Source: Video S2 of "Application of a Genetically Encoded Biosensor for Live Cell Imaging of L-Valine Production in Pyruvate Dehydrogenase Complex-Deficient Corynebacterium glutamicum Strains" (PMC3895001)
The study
The authors grow engineered L-valine-producing strains of the bacterium Corynebacterium glutamicum in microfluidic chambers and use a genetically encoded sensor to follow amino acid production in single living cells.

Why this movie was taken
It follows one microcolony of the ΔaceE Δpqo Δpgi sensor strain, which carries a plasmid for extra L-valine synthesis enzymes. The chromosomal Lrp-sensor makes eYFP (shown yellow, over grey phase contrast) in response to branched-chain amino acids such as L-valine, or methionine, inside the cell. Chambers are 40 x 40 µm and 1 µm high, so cells form a single layer under constant medium flow. Medium first contains acetate (needed by this strain for growth) and glucose, then glucose only; the text gives the change at about 18.5 h. Images were taken every 15 min; no clock is visible in the frames supplied. Scale bar 10 µm. The movie opens with a title card. Single panel.

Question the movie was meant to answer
How do growth and sensor signal of the cells behave over time, before and after the medium change?

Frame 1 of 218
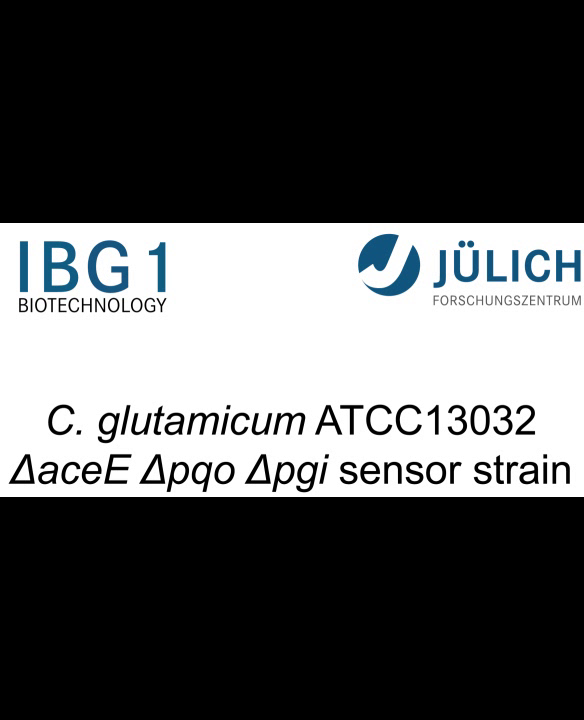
The system is a growing clone of *Corynebacterium glutamicum*, rod-shaped bacteria whose carbon flow has been rerouted toward L-valine. Deleting aceE disables the pyruvate dehydrogenase complex, so glucose-derived pyruvate cannot enter acetyl-CoA by its main route, and growth depends on supplied acetate, which the cells activate to acetyl-CoA. Losing pqo closes a side route from pyruvate to acetate. Losing pgi pushes glucose 6-phosphate into the pentose phosphate pathway, raising the supply of NADPH that valine synthesis consumes. Plasmid-borne enzymes then pull pyruvate toward valine.

Lrp normally senses branched-chain amino acids or methionine and switches on the exporter genes brnFE; here that response also drives eYFP. The signal therefore reports internal effector level indirectly and with a delay. If the eYFP is stable, growth will dilute it, while arrest will let it accumulate.

The experiment asks what happens when acetate is withdrawn but glucose remains. Growth should stall, and in related strains pyruvate is then available for valine, so the sensor may rise, perhaps unevenly between cells.

This frame is only the title card naming the strain. It shows no cells, so their starting number, growth and sensor state are still unknown.

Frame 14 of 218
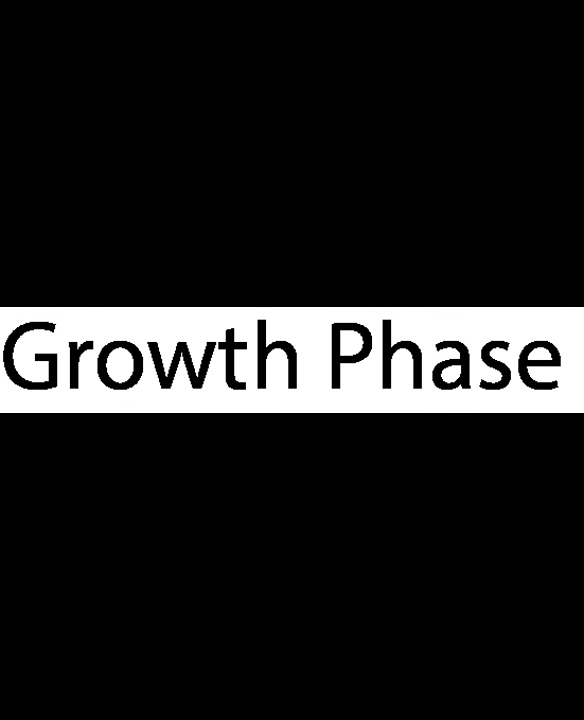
The cells are about to be followed in their growth phase, when medium supplies both acetate and glucose; this frame is a second card saying so, and no bacterium is visible yet, so nothing can be said about division or eYFP.

In this phase acetate should bypass the missing pyruvate dehydrogenase complex: cells activate it through acetyl phosphate to acetyl-CoA, which feeds the TCA cycle, the glyoxylate shunt and fatty acid synthesis. In related aceE-deficient strains, acetate also restrains glucose use and little valine is made until acetate runs out. I would therefore expect dividing cells with a low Lrp-sensor signal, since effector supply is small and growth dilutes any eYFP made. A bright cell at this stage would be informative, pointing perhaps to a slow-growing or stressed cell, or to eYFP carried over from the preculture.

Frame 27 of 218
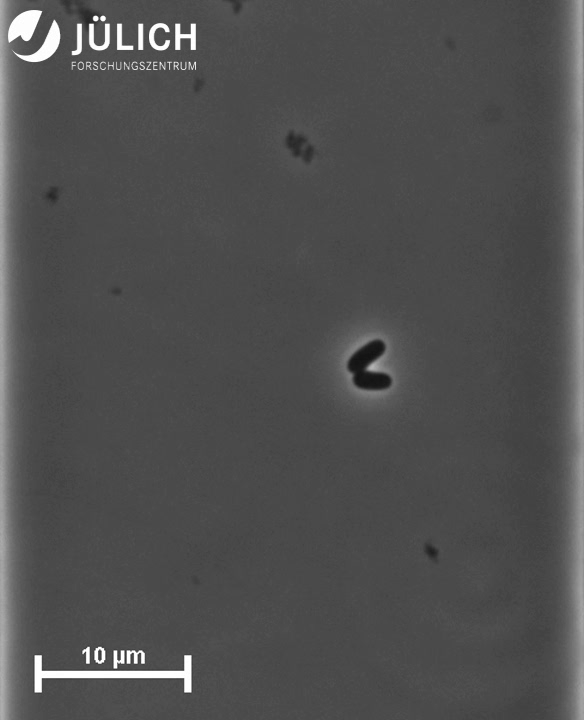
The colony starts from two *C. glutamicum* rods, each roughly 2.5-3 µm long and touching at one end in a V. This is the typical posture of freshly separated sisters, so they probably come from one mother, although the division itself is not shown. In related actinobacteria, the inner wall septates first, then the stressed outer wall tears abruptly on one side, leaving the other as a hinge on which the daughters snap apart. Each daughter would then elongate from its poles, where DivIVA recruits the wall-synthesis machinery.

Neither cell shows visible eYFP. This fits the low sensor output expected while acetate is supplied, and argues against much reporter carried over from the preculture. It does not prove that valine is absent: Lrp may be below its activation threshold, or the eYFP too scarce to detect. With a single live image so far, growth rate cannot be judged yet.

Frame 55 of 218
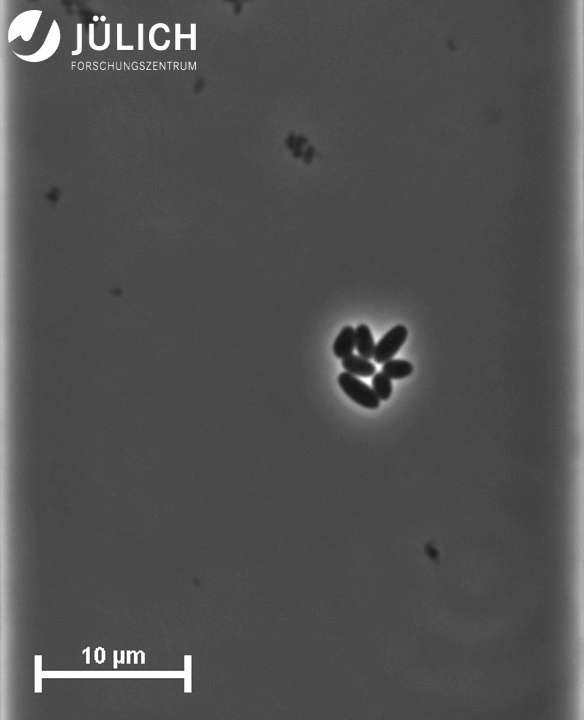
The cells are growing and dividing on acetate plus glucose, taking the colony from two to seven, or just under two doublings. This fits acetate supporting growth despite the blocked pyruvate dehydrogenase route. Both founders first elongated, then the upper one divided before its partner. One of its daughters divided just after the lower founder did and the other slightly later. At about that same time one of the lower founder's daughters also divided, very soon after its own birth, while its longer sister did not. That cell's septum was therefore probably begun almost at once, or even before its mother had separated, and the cell cycles are already out of step.

New sisters repeatedly end up at sharp angles, supporting the snapping separation proposed earlier, although the tearing itself is too fast to see. Some sisters are unequal, and the current cells range from about 2 to 3.3 µm. *C. glutamicum* lacks the Min and nucleoid-occlusion systems that centre the septum in many rods, and its septum is not always at midcell (PMC3566199), so uneven placement is a likely source of this variation.

No cell shows visible eYFP, even the later-dividing ones, consistent with low effector levels plus dilution by growth.

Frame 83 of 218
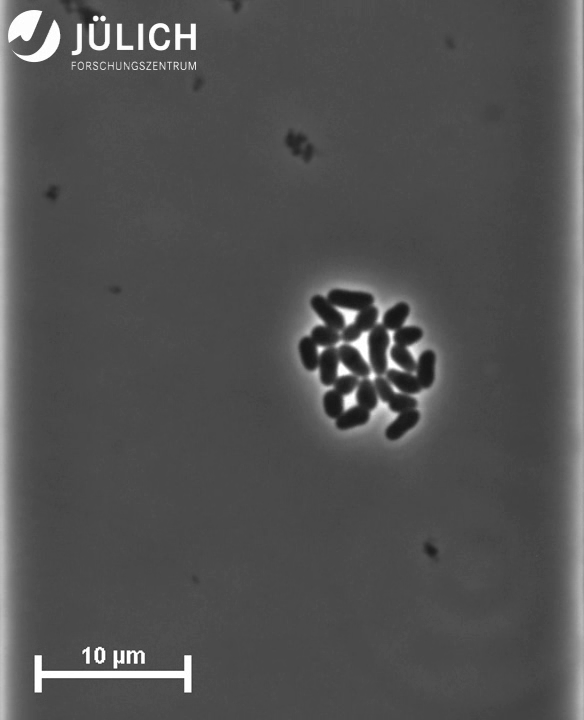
The colony keeps growing exponentially on acetate plus glucose, from seven cells to about 21, or roughly 1.6 doublings. That is close to the earlier pace, so acetate still appears to supply enough acetyl-CoA, and crowding has not yet visibly slowed growth. Each recorded image is held for two frames, so a doubling takes about nine images. With images 15 min apart that is a little over 2 h; if only every second image is shown, it is about 4.5 h.

Divisions are partly clustered: the two longest cells divide first, giving nine, all of which then mainly elongate before several divide close together. Shared ancestry probably keeps the cycles loosely aligned, while unequal sisters and differing growth gradually spread them. By now, long cells with shallow waists lie beside short, newly separated ones.

New sisters again swing apart, and elongating cells push neighbours outward. The colony thus becomes a loose, single-layered patch with gaps, rather than aligned files of rods.

Still no cell shows visible eYFP. Over several generations, even weak reporter synthesis would be diluted, so the dark cells do not exclude some valine production.

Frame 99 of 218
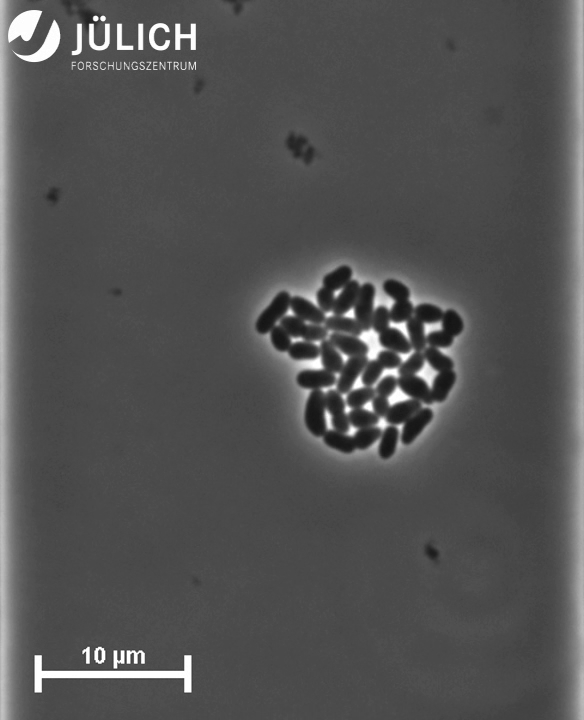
The colony completes about one more doubling on acetate plus glucose, from 21 cells to roughly 40, again in about eight or nine recorded images. Acetate therefore still supports growth, and the packed interior is not visibly starved. Cells divide at the centre as well as the rim, so flowing medium probably reaches all of them in this thin layer.

Division comes in pulses. About ten new cells appear early, the cells then mainly elongate with few separations, and roughly ten more appear near the end. Loosely shared cycle timing therefore still shows after more than four doublings. Since the founders, cell number has risen about 20-fold but total cell area only about 13-fold: the rods now divide at a smaller size, with a typical length near 1.8 µm against about 2.9 µm in the founders. The colony's footprint grows somewhat faster than the cells' own area, as daughters swinging apart loosen the packing.

No cell shows visible eYFP. Some 36 image steps have passed since the founders appeared, about 18 h if the shown images are 30 min apart but only 9 h at 15 min. The colony gives a uniformly dark baseline for the acetate phase.

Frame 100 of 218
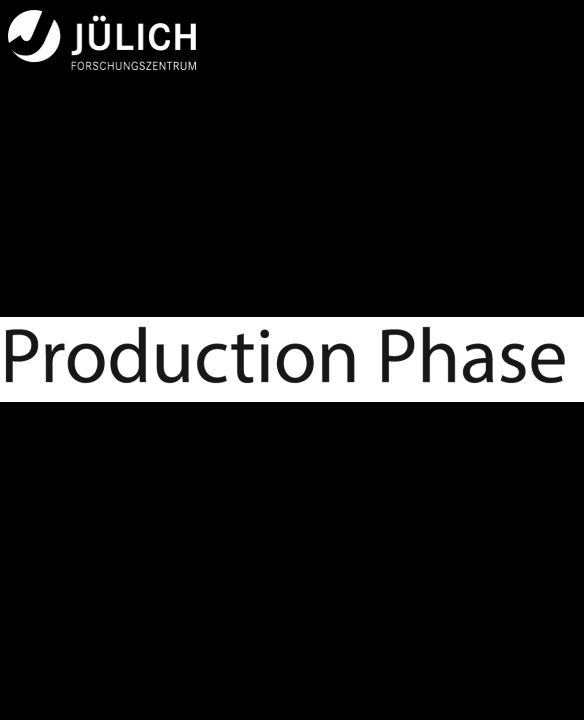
The colony now passes from acetate plus glucose to glucose alone. This frame is only the card announcing the production phase, so no cellular response is visible yet. It arrives after 37 recorded images, each held for two frames. The stated 18.5 h switch would then mean that the shown images are about 30 min apart and that the cells doubled about every 4 h; at the stated 15 min, only about 9 h would have passed, with doublings near 2 h. The movie itself cannot settle which.

With flow washing acetate out, the cells' small acetyl-CoA pool should drain quickly, starving lipid synthesis and the TCA cycle. Glycolytic pyruvate can still enter valine synthesis, which needs no acetyl-CoA. Making leucine or methionine does need it, so valine becomes the likelier cause of any Lrp-sensor rise, although amino acids released by protein breakdown could contribute.

I expect division to slow first and eYFP to follow, since the reporter must be made and mature. Flow should also remove exported valine, limiting cross-feeding, so differences in brightness would mainly reflect each cell's own state.

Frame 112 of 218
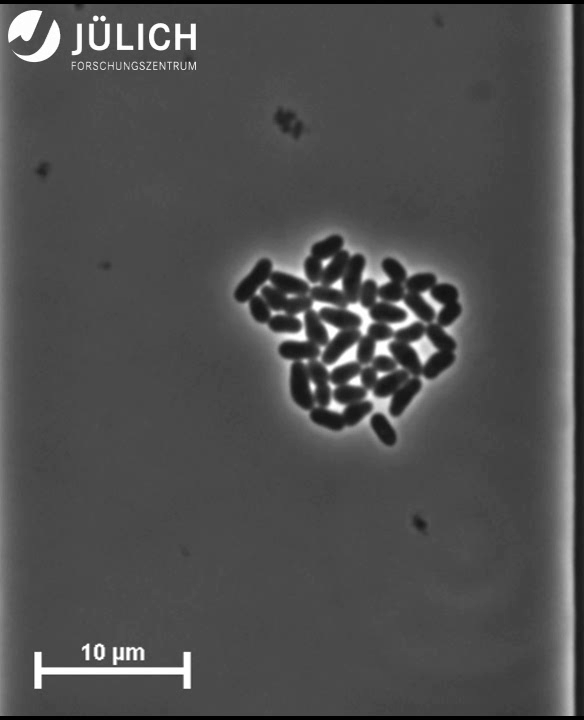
The colony enters the glucose-only phase with no visible sensor response yet. It has about 41 rods, essentially the roughly 40 counted before the card, and none shows visible eYFP. The same cells can be recognised on both sides of the card and have only lengthened a little, their total area up by about a tenth, so little real time has passed since the last growth image. The unchanged count therefore cannot be read as growth arrest, nor the dark cells as failure to make valine.

The cells meet acetate loss at different cycle stages, from newly divided rods about 1.5 µm long to rods near 3 µm. Cells close to division could probably still separate using lipid and wall precursors already made, while short cells would need fresh acetyl-CoA to complete a cycle. Any eYFP rise must wait for effector to accumulate, Lrp to activate the promoter, and the reporter to be made and mature. This is thus the dark starting point against which later change can be judged.

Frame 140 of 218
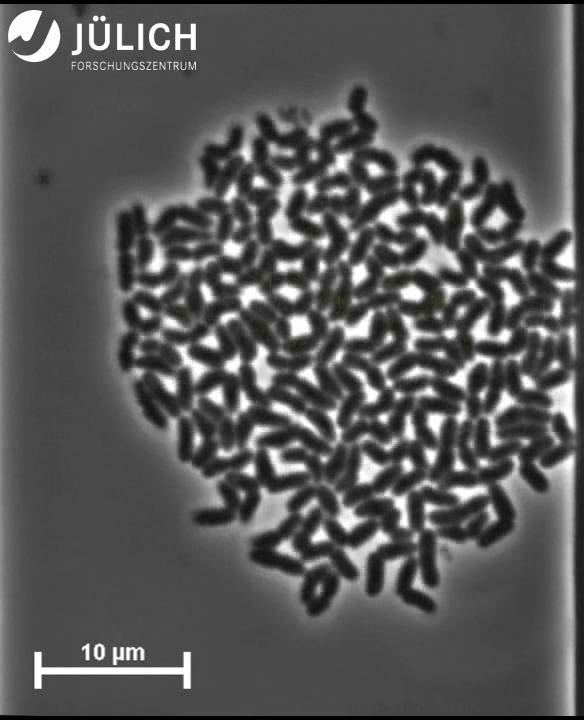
The colony does not stall at once: it keeps growing through the first part of the nominal glucose-only phase, from about 41 cells to well over 200, more than two doublings in 14 image steps. Cell area at first rises about 15% per image, twice the pace before the card, then slows steadily to about 6% per image by the end. The early jump appears as soon as the images resume, so a longer spacing between shown images could explain it as well as faster growth. My expectation of a prompt stop is not met, but the slowing is real and starts before any cell glows.

Residual acetate, or glucose-only medium reaching the chamber later than the card implies, could explain the continued growth, since existing acetyl-CoA and precursors could hardly support this much new membrane and biomass. Some other acetyl-CoA source is possible.

Divisions continue in the interior and at the rim. Snapping sisters still leave gaps, and the expanding colony reaches one chamber wall.

A few interior cells now show a barely visible eYFP signal, absent shortly before. If it persists, Lrp may be sensing rising effector, probably valine, where dense neighbours deplete acetate first. Most cells remain dark, though weak eYFP could lie below what the overlay displays.

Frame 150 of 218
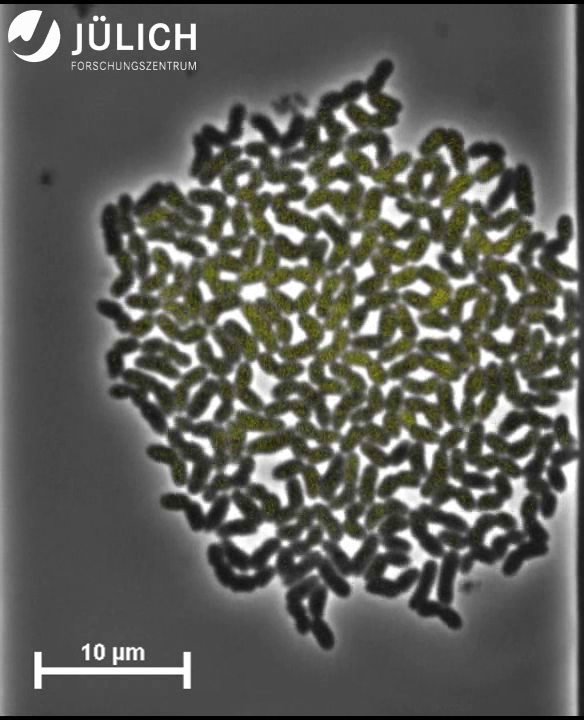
The colony now switches on the Lrp-sensor as its growth brakes further, so the faint interior signal noted earlier was real. eYFP appears first in central cells, then spreads outward until most interior cells glow, while many rim cells, especially on the side opposite the first-lit region, stay dark; cells deep in the colony are now about five times brighter than rim cells. Internal effector, probably valine, has passed Lrp's threshold, as expected once pyruvate no longer supports fast growth. Lrp responds less to valine than to leucine, methionine or isoleucine (PMC9834717), so valine would have to build up well.

Cells still divide, but their total area rises by only about a fifth over five images, far below the earlier pace, and their number rises faster than that. Rods therefore become shorter, suggesting that cells finish divisions already under way while elongating little. Slower dilution helps eYFP accumulate, though the rapid rise also points to new synthesis.

The inside-out order supports crowded neighbours using up residual acetate before rim cells run short. Exported valine lingering in the interior could contribute, and overlapping glow may exaggerate the gradient. Adjacent cells nevertheless differ in brightness, so each cell's own state matters too.

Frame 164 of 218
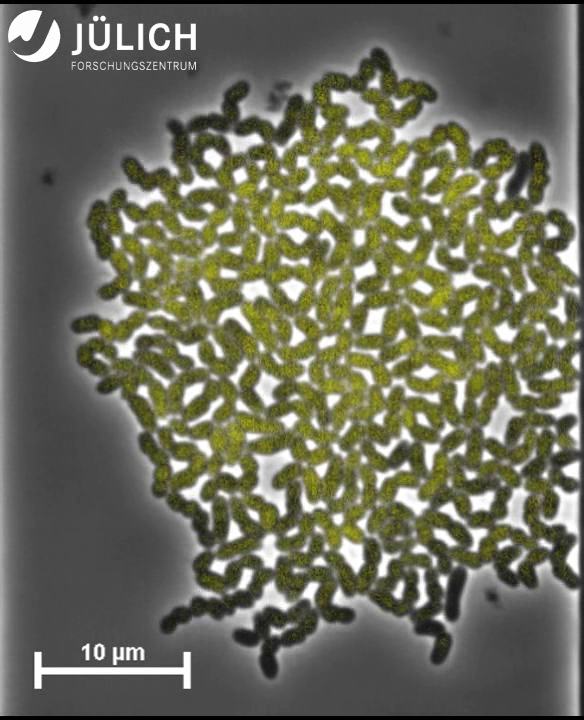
The colony has largely moved from making biomass to sustained Lrp-sensor output. Cell area grows only about 12% over seven images, while eYFP more than doubles in the interior and rises about fivefold at the rim, reaching most formerly dark rim cells. With so little growth, reduced dilution cannot explain this rise, so cells are probably still making eYFP, which fits valine accumulating internally as pyruvate is spared. The rim's late response suggests its cells crossed Lrp's threshold later, rather than lacking the capacity to respond.

Many rods become knobbly, and rim cells form bead-like chains of short segments, one of which swings outward. Segment number rises about twice as fast as cell area. Constriction and septation thus outlast elongation, resembling the reductive division proposed for starved mycobacteria, which shorten within hours (PMC11596219). Scarce acetyl-CoA probably limits the membrane and mycolic acids needed for lengthening.

Two smooth rim rods barely elongate, do not divide and stay dark beside responding neighbours. They may be dormant, damaged or lacking the production plasmid; arrest alone evidently does not switch on the sensor.

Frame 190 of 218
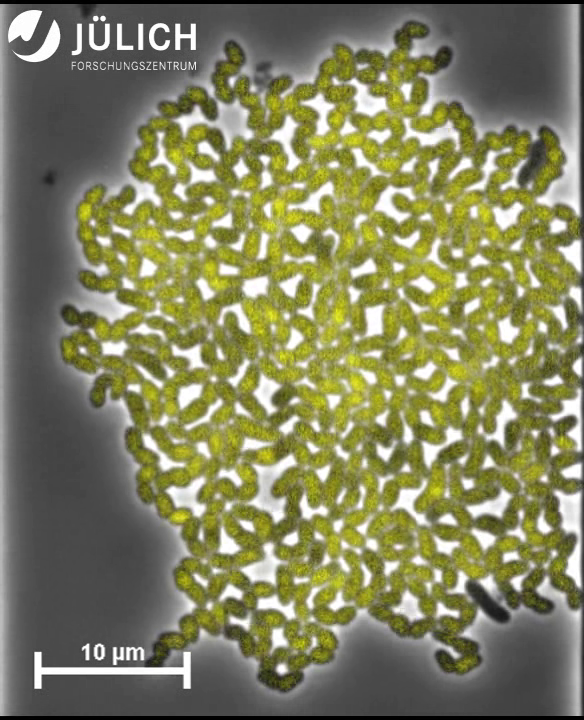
The colony barely grows but stays metabolically active: over thirteen images its cell area increases by only about a tenth, while eYFP climbs by half in the interior and more than doubles at the rim, so the formerly dim rim chains brighten most noticeably. They narrow the gap without closing it, from about two-fifths of the interior's brightness to two-thirds. The erosion of the inside-out gradient suggests that rim cells now largely share the acetate-starved state, while the part that remains may reflect their later start, overlapping glow in the packed centre, or some retention of valine there. Glucose can still supply pyruvate, ATP and, because Δpgi favours the pentose phosphate route, the NADPH valine synthesis needs. Stable eYFP would accumulate, so brighter cells need not mean faster valine production.

Rim chains bend, fold and resolve into stubbier segments, so some constriction and separation continue with little elongation.

Dim cells persist beside bright ones, pointing to differences in effector level or expression capacity. The two smooth rods stay dark; the lower one only pivots, apparently pushed by neighbours. Their failure to respond for this long makes mere delay less likely, and damage or loss of metabolic activity more likely.

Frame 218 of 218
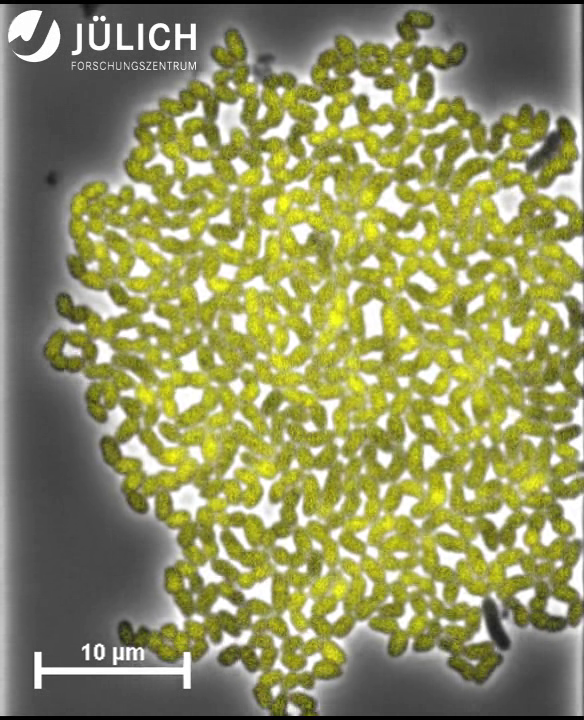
The colony ends in a production-like state: growth is very slow but not zero, and the Lrp-sensor stays on. Over fourteen images cell area rises only about 6%, the outline creeping outward by roughly a cell width in places, while eYFP rises by about a quarter in both the interior and the rim chains. The rim thus stays at about two-thirds of the interior's brightness. Two brief dims of the whole colony recover in the next image, so they reflect the imaging and not the cells. Glucose evidently still supports enough metabolism for reporter synthesis; recycled lipids or amino acids, or traces of acetate, might supply the little acetyl-CoA needed for residual growth.

Rim chains keep resolving into stubby, oval segments, and the lowest chain unfolds outward within one image, probably as attached sisters separate under pressure from behind.

Individual cells largely keep their rank: bright cells stay bright and dim ones stay dim as most brighten. This favours lasting differences in effector level, plasmid dose or expression capacity over momentary fluctuation. The two smooth rods remain dark and do not lengthen; the lower one is only turned and slightly bent by neighbours.

Overall, sensor output rose as growth slowed, well after the card marking the medium change, but eYFP alone cannot give the valine production rate.

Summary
This *C. glutamicum* strain cannot feed glucose-derived pyruvate into acetyl-CoA by its main route, so it needs acetate to grow. When acetate runs out, pyruvate can go to L-valine; Lrp senses valine and related effectors inside the cell and drives eYFP. Each recorded image is held for two frames, so absolute times are uncertain: the stated 18.5 h switch fits shown images 30 min apart, not 15.

On acetate plus glucose, two touching rods became about 40 shorter, dark cells in 36 image steps, doubling about every eight images with snapping divisions. After the production-phase card, growth continued for 14 more images to over 200 cells, probably on residual acetate. It slowed over the second half of that period; then eYFP appeared, first in the interior. Over the remaining 39 images cell area rose only by about 60%, rim cells lit up, and rods became short, oval segments. Because eYFP rose with little growth, cells were probably still making protein. By the end nearly all cells glowed unequally, while two smooth rods stayed dark.

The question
The movie answers the descriptive question clearly: cells grow without visible eYFP while acetate is supplied (frames 27-99), then slow down and switch the sensor on during the nominal glucose-only phase (frames 126-164), with signal still rising to the end (frames 190-218). Slowing precedes visible eYFP. Neither is immediate: frames 112-140 show over two further doublings, whereas in the companion ΔaceE movie growth falls to about a third within two images of the same card and nearly stops within about five.

The cause is answered only partly. Acetate is not measured, when the new medium reached the cells is not shown, there is no control without a medium change, and lower dilution accompanies new synthesis. Growth per image doubles exactly when images resume after the card, so spacing may differ between phases and growth rates cannot be compared across it. eYFP reports accumulated sensor output, so neither valine identity nor production rate is established by the movie alone.

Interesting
1. Two smooth rim rods stay dark and do not lengthen from about frame 164 to 218, beside glowing neighbours. They may be dead, dormant or plasmid-free; confidence is high that they differ, low on why. In the companion movie of non-fluorescent cells, one cell stays almost dark throughout while others glow and then abruptly lose their signal; these rods never visibly glowed. Viability and membrane-potential dyes, a constitutive second reporter and regrowth on acetate would separate these.

2. eYFP appears inside-out (frames 140-164); the rim then rises to about two-thirds of the interior's brightness and stays there. Crowded cells may deplete residual acetate first, or share exported valine. I am fairly sure of the order, less of the cause, since overlapping glow may exaggerate it. Varying flow rate, adding an acetate-responsive reporter, or deleting *brnFE* would test it.

3. Rods turn into chains of short segments as elongation slows: from frame 140 to 218 segment number roughly doubles while cell area rises about 60%. Division thus outlasts elongation, perhaps because acetyl-CoA limits membrane and mycolic acid synthesis. The shape change is clear, the mechanism a guess. Labelling new wall with fluorescent D-amino acids, marking DivIVA and FtsZ, and restoring acetate would test it.

